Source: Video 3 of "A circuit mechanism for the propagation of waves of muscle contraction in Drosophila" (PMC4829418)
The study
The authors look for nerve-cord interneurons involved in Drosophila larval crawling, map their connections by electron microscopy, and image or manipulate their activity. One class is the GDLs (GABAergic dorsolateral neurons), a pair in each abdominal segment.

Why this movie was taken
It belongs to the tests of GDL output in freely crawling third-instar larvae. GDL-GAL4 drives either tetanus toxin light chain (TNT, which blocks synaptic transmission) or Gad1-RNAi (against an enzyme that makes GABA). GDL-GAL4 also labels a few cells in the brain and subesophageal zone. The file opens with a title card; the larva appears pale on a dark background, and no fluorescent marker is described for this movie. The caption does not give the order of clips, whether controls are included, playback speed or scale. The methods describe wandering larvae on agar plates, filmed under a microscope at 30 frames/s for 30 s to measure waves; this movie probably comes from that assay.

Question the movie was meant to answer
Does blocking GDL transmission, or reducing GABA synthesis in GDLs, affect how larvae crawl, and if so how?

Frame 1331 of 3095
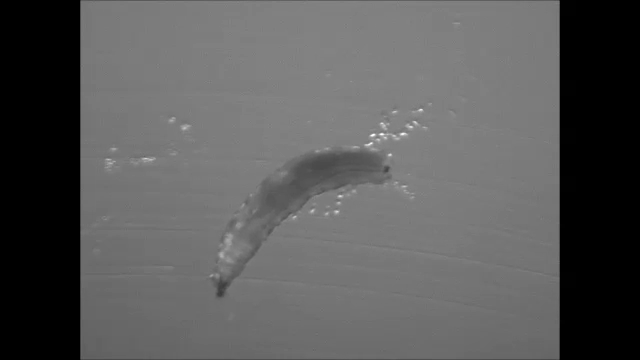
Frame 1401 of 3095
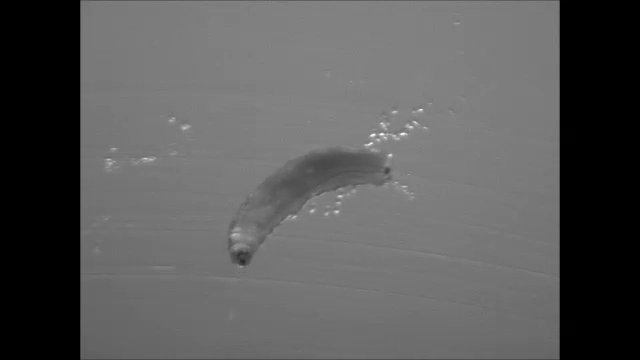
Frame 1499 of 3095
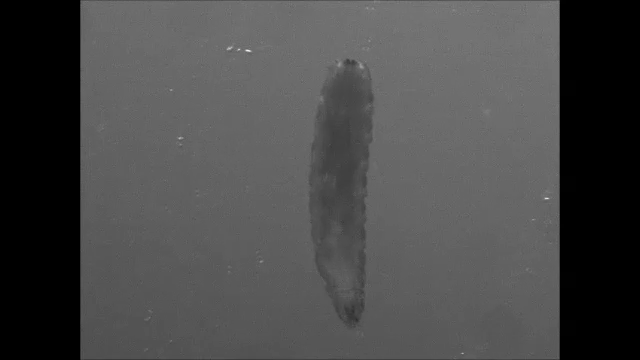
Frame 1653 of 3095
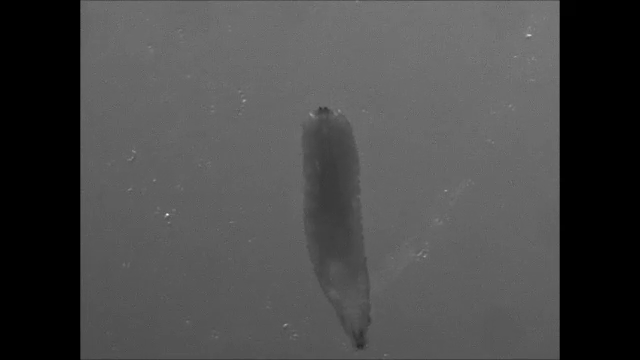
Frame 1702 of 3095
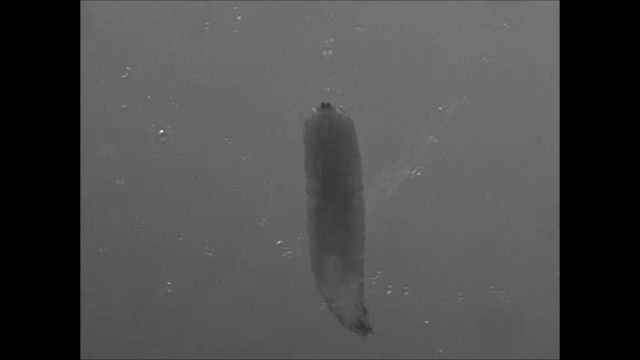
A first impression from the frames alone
Waves stay ordered and near normal size when they run, but the next wave starts late. Seen: in both GDL-deficient larvae the tail steps first and the head re-extends about 30 frames later, with steps of roughly 0.07 to 0.13 body lengths. Tail steps are about 55 and 65 frames apart, against 25 to 35 in controls, and the tail is nearly still between them. Known: GDLs are wired as a segment-to-segment timing element, which predicts altered propagation. Inference: GDL GABA may also gate when the next wave begins, for example by resetting A27h or posterior premotor circuits after a wave. Incomplete silencing could instead spare propagation and expose only a rate defect.

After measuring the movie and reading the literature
Larvae lacking GDL output crawl with long strides
In two larvae with a set of inhibitory nerve-cord cells silenced, all seven measured intervals between tail steps were longer than in one clean control, which fits the fivefold drop in wave rate and 40% longer waves that the source paper already plots; whether these cells control when a wave starts was not tested.

The deciding tests could not be run. They are silencing GDLs only in the gap or only in the wave, tracking every segment at full rate, and control clips of equal length. My attempts at a same-method control wave transit were too noisy.

A crawling larva sends a contraction wave from tail to head, pauses, and starts another. The first reader proposed that larvae without GDL output run near-normal waves but start the next one late.

What is seen: 7 of 7 tail-step intervals in two silenced larvae are longer than the 30-36 frames of the tsh-GAL80 control. In the Gad1-RNAi larva the tail steps five times in 33 s, at intervals of 240, 234, 72 and 66 frames. Four of five waves climb the body in order in about 1.0 s; the fifth is disordered. In the two late gaps the tail is almost still. In the TNT larva the intervals are 55, 67 and 53 frames, with the head following in four of four steps, 28-47 frames later.

What speaks against the reading: the quoted spacing is the mutants' best stretch. The TNT larva's gaps after head extension are only 16-22 frames in three of three, so in that larva the wave is not clearly spared. It then makes no tail step for its last 110 frames. One of three intervals in the Gad control is about 55 frames, across a head cast. Control clips last 5-7 s against 33 s. The iav>TNT control could not be registered, and the early TNT clip was not reliably tracked.

The source paper supplies the group answer. Figure 3 shows waves about 40% longer with TNT and Gad1-RNAi, and 13 waves per minute with TNT against 46-59 in controls, restored by tsh-GAL80. Propagation is therefore not normal. Arithmetic on those numbers gives about 3.2 s of non-wave time per wave against 0.2-0.4 s, some of it turning and head casting. The passages I read do not make that split.

A pause-dominated slowing is also how larvae ordinarily crawl slowly. PMC10409504, which I opened, shows that the interwave phase mainly sets stride frequency, and that inhibiting GABAergic A26f neurons lengthens it without a significant wave effect. Weaker drive or more turning would look the same as a GDL gate.

So the long strides are confirmed in these two larvae, the near-normal waves only in part, and the gating idea is untested. The low wave rate is already in print; what remains new is arithmetic. Video 6, which I opened, activates GDLs and cannot repeat the test.

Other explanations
1. GDL GABA gates when the next wave starts, by reset of A27h or posterior premotor circuits (about 10%). For: group non-wave time rises far more than wave time; tsh-GAL80 restores frequency, placing the cause in the cord. Against: wave duration also rises 40%; TNT gaps are short (16-22 frames, 3 of 3); no manipulation confined to the gap; chronic silencing cannot separate gate from drive.

2. Head casts, turns and curling replace crawling (about 40% as a contributor; compatible with the best explanation). For: the 240 and 234 frame intervals contain head casts; so does the Gad control's gap of about 55. Against: the 72 and 66 frame intervals have quiet tails and no large head cast.

3. Clip selection, short straight control runs against long mutant clips (about 5% as the whole account). The bias is real in this movie. Against: the group frequency plot, n=10 (Figure 3D).

4. Incomplete silencing sparing propagation (about 8%). For: RNAi reduces GABA staining and need not abolish it. Against: TNT and RNAi both lengthen the wave.

5. Plate motion (under 5%). It overlaps the 1283 and 3019 steps; the other 7 of 9 do not fall in those two large moves.

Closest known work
Nearest: PMC4829418 (source, opened): same experiment; frequency about 1/5, wave duration up 40%. Left as new: only the arithmetic split into wave and non-wave time.

PMC10409504 (opened): larvae set stride frequency mainly by the interwave phase; inhibiting GABAergic A26f lengthens the interwave phase with no significant wave change. Same: longer pause after losing a GABAergic cord class. Different: transverse-muscle circuit, acute silencing; GDL loss also lengthens the wave. My keyword search found no GDL passage in it.

PMC10499525 (opened): review; GDL innervates A27h and regulates crawling speed; nothing on the pause in the passages returned.

PMC6805931 (opened by keyword, a check, no match for GDL or interval): abstract says GABAergic Maf neurons regulate speed.

PMC4559423 and PMC3616270: abstract openings only, not opened.

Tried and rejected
- Brute-force plate registration returned nothing; FFT version used.
- iav>TNT control registration failed even after removing fixed background.
- First TNT tail tracker drifted off the larva, discarded; reseeded at 1153.
- TNT midline flipped head and tail, so not used for delays.
- tsh control tail tracking drifted; plate-independent length used.
- Flow kymographs of the controls were too noisy to give a transit, so there is no same-method control delay.
- A wild-type cubic from PMC10409504 gave about 1.0 s wave and 1.2 s pause at a 2.2 s stride, like the Gad1-RNAi larva. The printed coefficients have inconsistent signs and I guessed them, so this is a lead only and carries no weight.

